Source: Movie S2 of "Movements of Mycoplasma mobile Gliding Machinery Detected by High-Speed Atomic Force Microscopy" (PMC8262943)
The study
M. mobile is a flask-shaped bacterium, about 0.8 µm long, that glides on solid surfaces. It has a single membrane and no peptidoglycan wall. Its gliding machinery has parts outside and inside the cell. The authors immobilise cells on glass in buffer and scan them from above with a fine probe in tapping mode. The strain is a gli521 (P476R) mutant activated for binding.

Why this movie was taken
It records repeated scanning of an immobilised cell, as part of working out which part of the cell the probe detects. There is no fluorescent marker; the colour scale is taken to show relative height, brighter being higher. Single panel, 500 by 500 nm, 150 by 150 pixels (about 3.3 nm per pixel). Lines are scanned left to right and each image from bottom to top. The cell front points to the upper right. The printed clock runs from 0 to 41 s over 42 frames, about 1 s per frame; the caption says 3 fps, which does not match.

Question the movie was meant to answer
What does the probe detect at the cell during repeated scanning, and does it change over time?

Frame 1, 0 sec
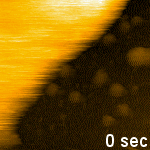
Mycoplasma mobile glides by pulling itself over a surface with protein legs. Earlier work places Gli349 (the leg that grips sialylated sugars), Gli521 (the crank that transmits force) and Gli123 (the mount) on the outside. Inside, beneath the membrane, lie chains of motor particles related to ATP synthase, whose ATP-driven force is thought to cross the membrane to the legs. With a single membrane and no peptidoglycan wall, the cell is soft, so a tapping probe may feel through the envelope to stiff structures beneath, or disturb it. Repeated scans should show whether the probe is reading outer surface, underlying machinery or both, and whether the reading changes.

At the start, the cell is attached to the glass and stands as a tall, continuous body, with only part of its 0.8 µm length in view. Its flank runs obliquely toward the front, and it is highest toward that end. No ordered particles or chains are resolved; its surface shows only streaks along the scan lines, which probably reflect a yielding envelope or imperfect probe tracking. A much lower ledge lies at its rearward margin. The low mounds on the glass, mostly some 40 nm wide, are probably adsorbed protein or shed cell material; height alone cannot identify them.

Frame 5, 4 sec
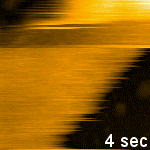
The immobilised cell abruptly takes a new place in the scan, mainly because the view slides over it. During the first second, its flank and the mounds drift together by some 30 nm, so that is stage drift, not gliding. Near the end of the 2 s scan, part of the opposite flank suddenly appears beside bare glass. By 3 s the near flank lies roughly 210–230 nm farther out, and two recognisable mounds on the glass beside it have moved about 170 nm the same way. The glass therefore shares most of the step, which neither gliding nor pushing of the cell would give. The flank also closes on those two mounds by some 40–70 nm and covers their neighbours; this remainder is probably the soft envelope spreading or the body being pushed by the probe.

From 3 to 4 s, the near flank largely holds its place. A lower band now crosses the body, beginning abruptly along a scan line, so it probably records the soft cell yielding or the probe's contact changing mid-scan rather than an anatomical boundary. No internal chains are resolved yet.

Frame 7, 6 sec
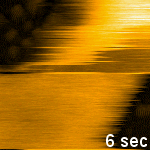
The cell stays attached while the view slides again, and its soft edge probably yields under the probe. The near flank barely moves until 5 s, then by 6 s lies roughly 90–120 nm farther out; the mound beside it moves about 75 nm the same way, so most of this step belongs to the view, not to gliding or swelling. The slide probably falls partway through the 5 s scan, because the forward glass, scanned last, shows no further shift at 6 s. There the mounds hold within about 5 nm while the opposite flank draws in by some 40–80 nm and exposes more of them, which is local yielding or pushing aside of the body.

The low band recurs in all three scans, starting at progressively earlier scan lines, so a single chance slip is unlikely. Its sharp start still follows a scan line, but by 6 s its upper edge tapers obliquely, leaving it about 30 nm wide beside the opposite flank and over 80 nm on the other side. I suspect that the probe repeatedly loses or presses into a soft or loosely held area. The low shelf now clearer beside the opposite flank may be thin, spread envelope. The taller forward area looks wider, but no motor chains are resolved.

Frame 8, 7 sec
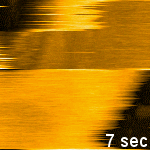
The front part of the cell now reads as a broad lower surface, probably because the wall-less envelope is being pressed down or is giving way over stiffer material beneath. The low band spans nearly 130 nm across the whole body, against about 30 nm beside the opposite flank and over 80 nm on the other side at 6 s, and farther forward it reaches almost the edge of the scan. The rearward near flank and a mound beside it stay put, so the early part of the scan has not drifted. On the lines scanned later, however, the opposite flank lies roughly 100 nm farther out and the familiar mounds beside it are gone. The view has therefore probably slid partway through the scan, which could stretch the band as well as shift that flank; local pushing aside remains possible.

The low surface is smoother than the tall remnant, so the probe probably tracks firmer or better-supported material there. Along their ragged border, neighbouring scan lines switch between the two heights, as expected if contact flips between a soft upper layer and a lower one. Torn envelope or a feedback change could look similar. Faint undulations appear, but no motor chains are resolved. The band's onset no longer moves to earlier lines.

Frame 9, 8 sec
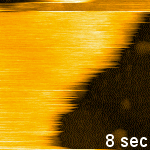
The cell stays on the glass, and this scan mostly shows a more rearward stretch of it. The near flank, the start of the low band and a mound that is probably the same one all shift about 200 nm together, with little change in their spacing. This points to a moved scan window or rapid stage drift, not gliding or the probe dragging the cell.

The low band's onset travels with the cell, so it probably marks a place on the body where the soft envelope gives way or the probe's contact changes, although its straight edge still follows a scan line. Beyond about 30 nm of low surface, a tall strip returns beside the opposite flank, against nearly 130 nm before, so the height there is not steadily collapsed. It fills only the last three lines, and the surface deeper in the forward body is still low, so recovery of the whole front cannot be judged. The cell just behind the onset reads slightly taller, perhaps because displaced contents bulge there. No internal chains are resolved.

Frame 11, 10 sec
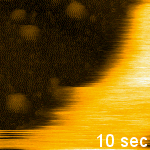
The cell deforms locally, then the scan window probably moves across it to its opposite flank. From 8 to 9 s, two rearward mounds on the glass stay put while the near flank changes: one stretch draws in by some 20–30 nm, and a more forward stretch reaches outward by about 50 nm over a mound. This is probably soft envelope yielding, although the window may already have begun to slide.

Late in the 9 s scan, the probe meets glass where the previous line met cell, an edge jump of roughly 200 nm. Lines are only milliseconds apart, so gliding is too slow. At 10 s, a different mound pattern fills the glass beside the opposite flank.

At the end of the 9 s scan, the tall strip inside the opposite flank gives way to a lower surface deeper in the forward body, so the front still has two heights. At 10 s the visible edge reads high, but the deeper part is mostly out of view, so persistence or recovery of the low surface cannot be judged. A thin shelf beside the flank ends along one scan line; it may be soft material with unstable contact or a mound partly hidden by the cell. No internal chains are resolved.

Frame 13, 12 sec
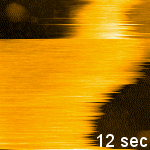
The cell stays fixed to the glass while the view slides across it. During the 11 s scan, the rear mound stays put, but forward mounds shift by up to 130 nm and look stretched. The flank beside them shifts by a similar amount, so its new bulge is not swelling. The 12 s scan starts with the near flank in view; late in it, the opposite flank and glass appear abruptly along one scan line, where the line before read tall cell. A recognisable mound pair lies at its earlier distance from that flank. Either the view jumped, or the probe had been held high beyond the true edge.

Farther back, the opposite flank draws in by some 40–80 nm at 11 s while the mounds beside it hold, exposing a second mound, so the thin shelf at 10 s was probably at least partly a mound on the glass.

The forward body shows a low surface about 150 nm inside the opposite flank at 12 s, a corner of which is already visible at 11 s. It stands above the glass, bordered by a tall ridge, and probably marks envelope pressed or broken down over stiffer material. The ragged near flank fits unstable probe contact with soft material. No internal chains are resolved.

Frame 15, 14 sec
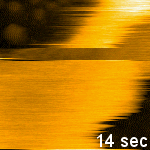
The soft, fixed cell again gives way under the probe. A low band, absent at 12 s, crosses the body over about 20 nm at 13 s and 40 nm at 14 s, merging with the low forward surface. From 13 to 14 s the glass mounds barely move, while the band starts some 20 nm earlier in the scan, so it really widens. The tall ridge returns on the next lines, which fits a temporary loss of support or flipping contact better than permanent collapse.

A shift of about 65–80 nm partway through the 13 s scan probably moved the rest: forward mounds shift first, and the rear flank follows one scan later. Gliding is not shown.

In all three scans the opposite flank appears abruptly on the same side of the body, so a one-off window jump cannot explain it. The probe may be pushing the oblique body aside and releasing it, or its contact may switch. The ragged edge fits yielding material; no internal chains are resolved.

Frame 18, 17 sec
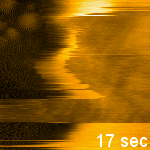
The cell's forward body now reads mostly as a low surface behind a thin tall rim, so the probe is probably pressing down, or has broken, the wall-less envelope over firmer material. From 14 to 15 s little changes. By 16 s the low area reaches farther inside the opposite flank, whose forward part draws in by some 50 nm. The small mounds on the glass beside it shift rearward by 30–40 nm, while a mound scanned earlier moves only about 10 nm. Drift late in the scan would move an oblique flank by about that much, so yielding need not be involved. At 17 s only a ragged rim about 35–100 nm wide and a forward patch stay tall. Faint mottling covers the low surface, but no particle chains are resolved.

Most of the sudden exposure at 17 s is probably a shift of cell or window: the opposite flank now appears even rearward, where earlier scans showed only body. Two mounds that look the same as before lie some 160 nm away from their earlier places, together, so the glass takes part in the shift. Gliding is not shown.

The low band also crosses what reads as glass on the lines before and after. Collapsed envelope alone cannot explain that; a contact or height-tracking change probably contributes.

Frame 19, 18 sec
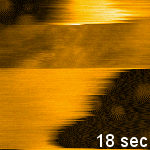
The cell's low surface partly recovers its height, so the probe is probably pressing the wall-less envelope down or tracking it differently, not simply breaking it open. The tall forward patch begins about 30 nm farther back than at 17 s, while what looks like the same mound beside it barely shifts. This weakens the broken-envelope option in my last note.

Farther back, the scan starts on a tall, continuous body and its near flank, with mounds on the glass beyond. After a low band of about 145 nm, it ends at the opposite flank, roughly where that lay at 17 s. Such a shift between views fits the cell or scan window moving back and forth better than gliding.

The band again replaces both tall cell and bare glass within one scan line, so a contact or height-tracking change still contributes. A faint oblique step inside it may be the opposite flank at reduced contrast. No motor chains are resolved.

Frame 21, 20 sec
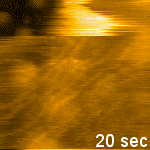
The probe now tracks a low, gently relieved surface across most of the cell, probably because the soft envelope is pressed against firmer material below. At 19 s the low band starts about 25 nm farther back; at 20 s it begins with the scan, and only the forward 120 nm returns to the tall state. Tall near flank and bare glass vanish together, so a shifted view or changed contact must contribute. Heights in this area cannot be taken as true cell thickness.

The forward tall edge, a glass mound and a patch on the low surface all shift rearward by some 30–40 nm, mostly drift. That the patch travels with them suggests that the low surface is real relief, not noise. An oblique groove is probably the opposite flank at reduced contrast, with a glass mound beyond.

Faint ridges now run roughly lengthwise. They could be stiff internal machinery showing through, or envelope folds; no separate particles or regular spacing are resolved.

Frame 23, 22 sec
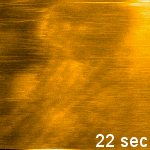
The probe now follows the low surface along almost the whole visible cell, probably by pressing the soft envelope against firmer material. At 21 s a tall forward rim is still present, though narrower and ragged; at 22 s it is gone apart from the last few lines. The forward flank lies some 40–50 nm farther out than the rim did, perhaps spread envelope, although reduced contrast makes this uncertain. Deeper in the body, the forward part reads higher, perhaps displaced contents or better-supported envelope.

At 21 s one scan line loses both rim and glass between normal lines, so a brief contact or tracking change is involved, and loss of the rim need not be permanent collapse.

Lengthwise ridges and the patch beside the flank shift rearward together by about 35–40 nm, then hold at 22 s. Their persistence supports real relief. Internal machinery or envelope folds remain possible; no particles or regular spacing are resolved.

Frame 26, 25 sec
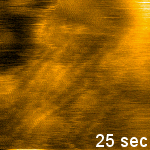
The cell now holds almost still, and the probe keeps following the low surface without new collapse or recovery of the tall one. At 23 s the rearward ridges and the patch beside the flank shift outward by about 45–55 nm, while the forward flank and two knobs just inside it barely move; all then nearly hold to 25 s. The rear probably caught up with a drift that occurred partway through the 22 s scan. The forward flank's outward move that I read as perhaps spread envelope is therefore better explained by drift.

Glass beside the forward flank, a mound on it and the grooves between ridges stand out more clearly, either because the probe follows relief better or because the height scale changed. The ridges and knobs persist across scans, so they are probably real structures, perhaps stiff machinery felt through the membrane. Envelope folds remain possible: two knobs some 50 nm apart do not establish a motor chain.

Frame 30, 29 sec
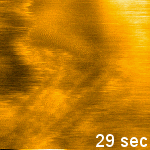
The cell's low surface keeps the same relief while the view slides along it, so the probe is probably following a stable layer rather than tearing it away progressively. The two forward knobs first shift rearward late in the 27 s scan, and by 28 s the knobs, the rear ridges, the patch beside the flank and the mound on the glass have all moved some 75–80 nm together. That is drift or window movement, not gliding. At 29 s only the forward part also moves sideways, by about 50–65 nm, so its new bulging flank is probably scan distortion rather than swelling.

At 28 s a tall state returns over roughly the last 75 nm scanned, then reads low again one scan later, which favours reversible pressing or a contact change over permanent rupture. General dimming there probably reflects rescaled height.

The knobs' spacing reads about 45 nm, then 60 nm, as drift stretches it, so it cannot identify motors; envelope folds remain possible.

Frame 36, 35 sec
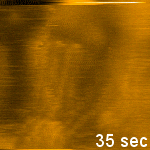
The cell's low-surface relief outlasts further changes in probe contact, so the probe is probably following a stable layer. At 30–31 s, grooves and a narrow lengthwise ridge stand out sharply. A third knob now extends the row; their roughly 60 nm spacing recurs through 35 s, so drift explains less of it than I suggested. Lengthwise ridges run rearward from the row, perhaps stiff machinery beneath the membrane or folds in it. The row runs across the cell, so it does not show particles along a motor chain.

From 32 s, glass with mounds replaces the forward body, beyond a tall strip by 33 s. At 34–35 s that boundary keeps about 125 nm from the knobs as both shift, so glass mostly leaves view without the cell recovering. It may lie near the cell front, but its alignment with scan lines implicates probe contact.

At 35 s, knob-to-patch distance grows about 75%, probably drift stretching the scan rather than elongation.

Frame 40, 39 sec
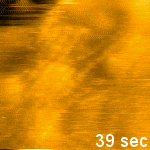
The cell's low-surface relief springs back to its earlier proportions, confirming that the stretch at 35 s was scan distortion, not elongation. By 36 s the distance from the knobs to the patch beside the flank has fallen from about 285 to 155 nm, and the ridges run obliquely again. Both hold through 39 s, while knobs, patch and glass mound step some 40 nm sideways together at 38 s and about 45 nm forward at 39 s, which is drift. The knob row keeps its 55–70 nm spacing until it blurs at 39 s, and a rounded rise ahead of it persists at a fixed distance. This supports a real, fairly stiff layer, perhaps machinery under the membrane; folds remain possible and no motor chains are resolved.

The tall forward state returns over about 50 nm at 37 s and 75 nm at 38 s, then nearly vanishes. At 39 s the glass beside it flips between heights line by line while the adjacent cell changes little, so compression of the cell cannot be the whole cause; probe contact or height tracking must contribute. The rearmost relief, scanned first, looks stretched in this scan, probably by the same drift.

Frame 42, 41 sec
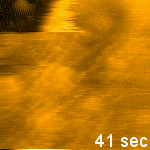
The cell's tall forward rim returns in two successive scans, so repeated scanning has not permanently flattened this soft edge. At 40 and 41 s, glass again reads dark over the last 90–105 nm scanned, bordered by a ragged tall strip about 70–100 nm wide. On the same lines, the low surface deeper in the body and its rounded rise continue almost unbroken. The adjacent cell therefore does change with the glass, unlike at 39 s, but only at the rim. Probably a yielding envelope edge and a contact or tracking change act together, while the deeper layer is firmer.

The knob row is no longer seen. The rise and the patch have hardly moved since 39 s, so part of the row now lies where the tall strip is read; the upper surface is probably hiding it there. Farther back, the relief keeps its layout: a rounded bump some 50 nm across stands out clearly again, at the same place relative to the patch and the rise as in scans up to 38 s, after the distorted scan at 39 s blurred it. Only the deepest hollow lies about 30 nm farther back at 41 s, which drift or probe wear could explain.

Overall, the probe's reading changes from tall outer surface to largely low relief. Machinery beneath the membrane remains plausible, but this movie resolves no motor chains and shows no gliding.

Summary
Mycoplasma mobile glides on external protein legs that earlier work suggests are driven by ATP-dependent motor chains beneath its single, wall-less membrane. This cell stays attached to the glass. Most of its apparent jumps are shared by mounds on the glass, so they are drift or changes of view, with smaller shifts of its edge from yielding or pushing by the probe; none needs gliding. At 0 s the cell reads as a tall, streaky body, as expected of a soft envelope. From 3 to 8 s a low band crosses it, broadest at 7 s, and low surface remains in the parts of the front seen at 9–16 s. By 17 s it fills much of the forward body behind a tall rim; at 18 s the tall surface partly returns, and by 22 s the low surface dominates. From 23 to 41 s this layer keeps its layout: lengthwise ridges, a patch beside the flank, a rounded rise and a bump hold their relative positions through drift and passing scan distortion. The tall rim returns briefly at 28, 33–35, 37–38 and 40–41 s, so the envelope is probably pressed down reversibly, together with changes in probe contact.

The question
The movie answers partly. The probe's reading clearly changes: at 0 and 8 s it mostly follows a tall, featureless surface, probably the yielding envelope; at 17 s it reads both tall and low surfaces; at 25 s it follows a low layer whose fine relief runs along the cell's long axis, which the tall surface and the glass do not show. That relief moves with the cell across scans, so it is probably real and firmer than the envelope edge. The change is not simply irreversible, since the tall rim returns at 41 s. The low state also replaces bare glass within single scan lines, so contact or height tracking contributes. Electron microscopy places 28 chains of motor particles at 31 nm intervals along the inner membrane (PMC8406192), so lengthwise ridges are what the machinery could give. Here no regular particle spacing emerges, although finer, filtered scans in the same study show particles about 28 nm apart. Whether this layer is machinery, folded membrane or outer protein therefore stays open.

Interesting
1. The cell's edge switches between two heights while the layer deeper in the body barely changes (40–41 s). A soft margin may surround a stiffer, supported interior. I am moderately sure of the switching, less of its cause. Force-distance mapping at several forces, with feedback error recorded, would separate compression from tracking loss.

2. Three knobs about 55–70 nm apart form a row across the cell, with ridges running rearward from it and a rounded rise ahead of it (30–38 s). They could be ends of parallel stiff structures beneath the membrane, near the lumpy bell that earlier work places at the tip of the protrusion, or folds. Confidence in persistence is fair, in identity low. Scanning mutants lacking internal motor proteins, and matching the same cells to electron tomography, would test this.

3. The low relief looks the same before and after the tall rim covers part of the front, and the knob row is lost from view where the tall strip is read (40–41 s). The envelope may rise back over an unmoved layer. I am fairly sure of the constant layout, less sure that the strip hides the knobs. Lowering the tapping force on such a cell and then raising it again should make the knobs vanish and return if this is right.

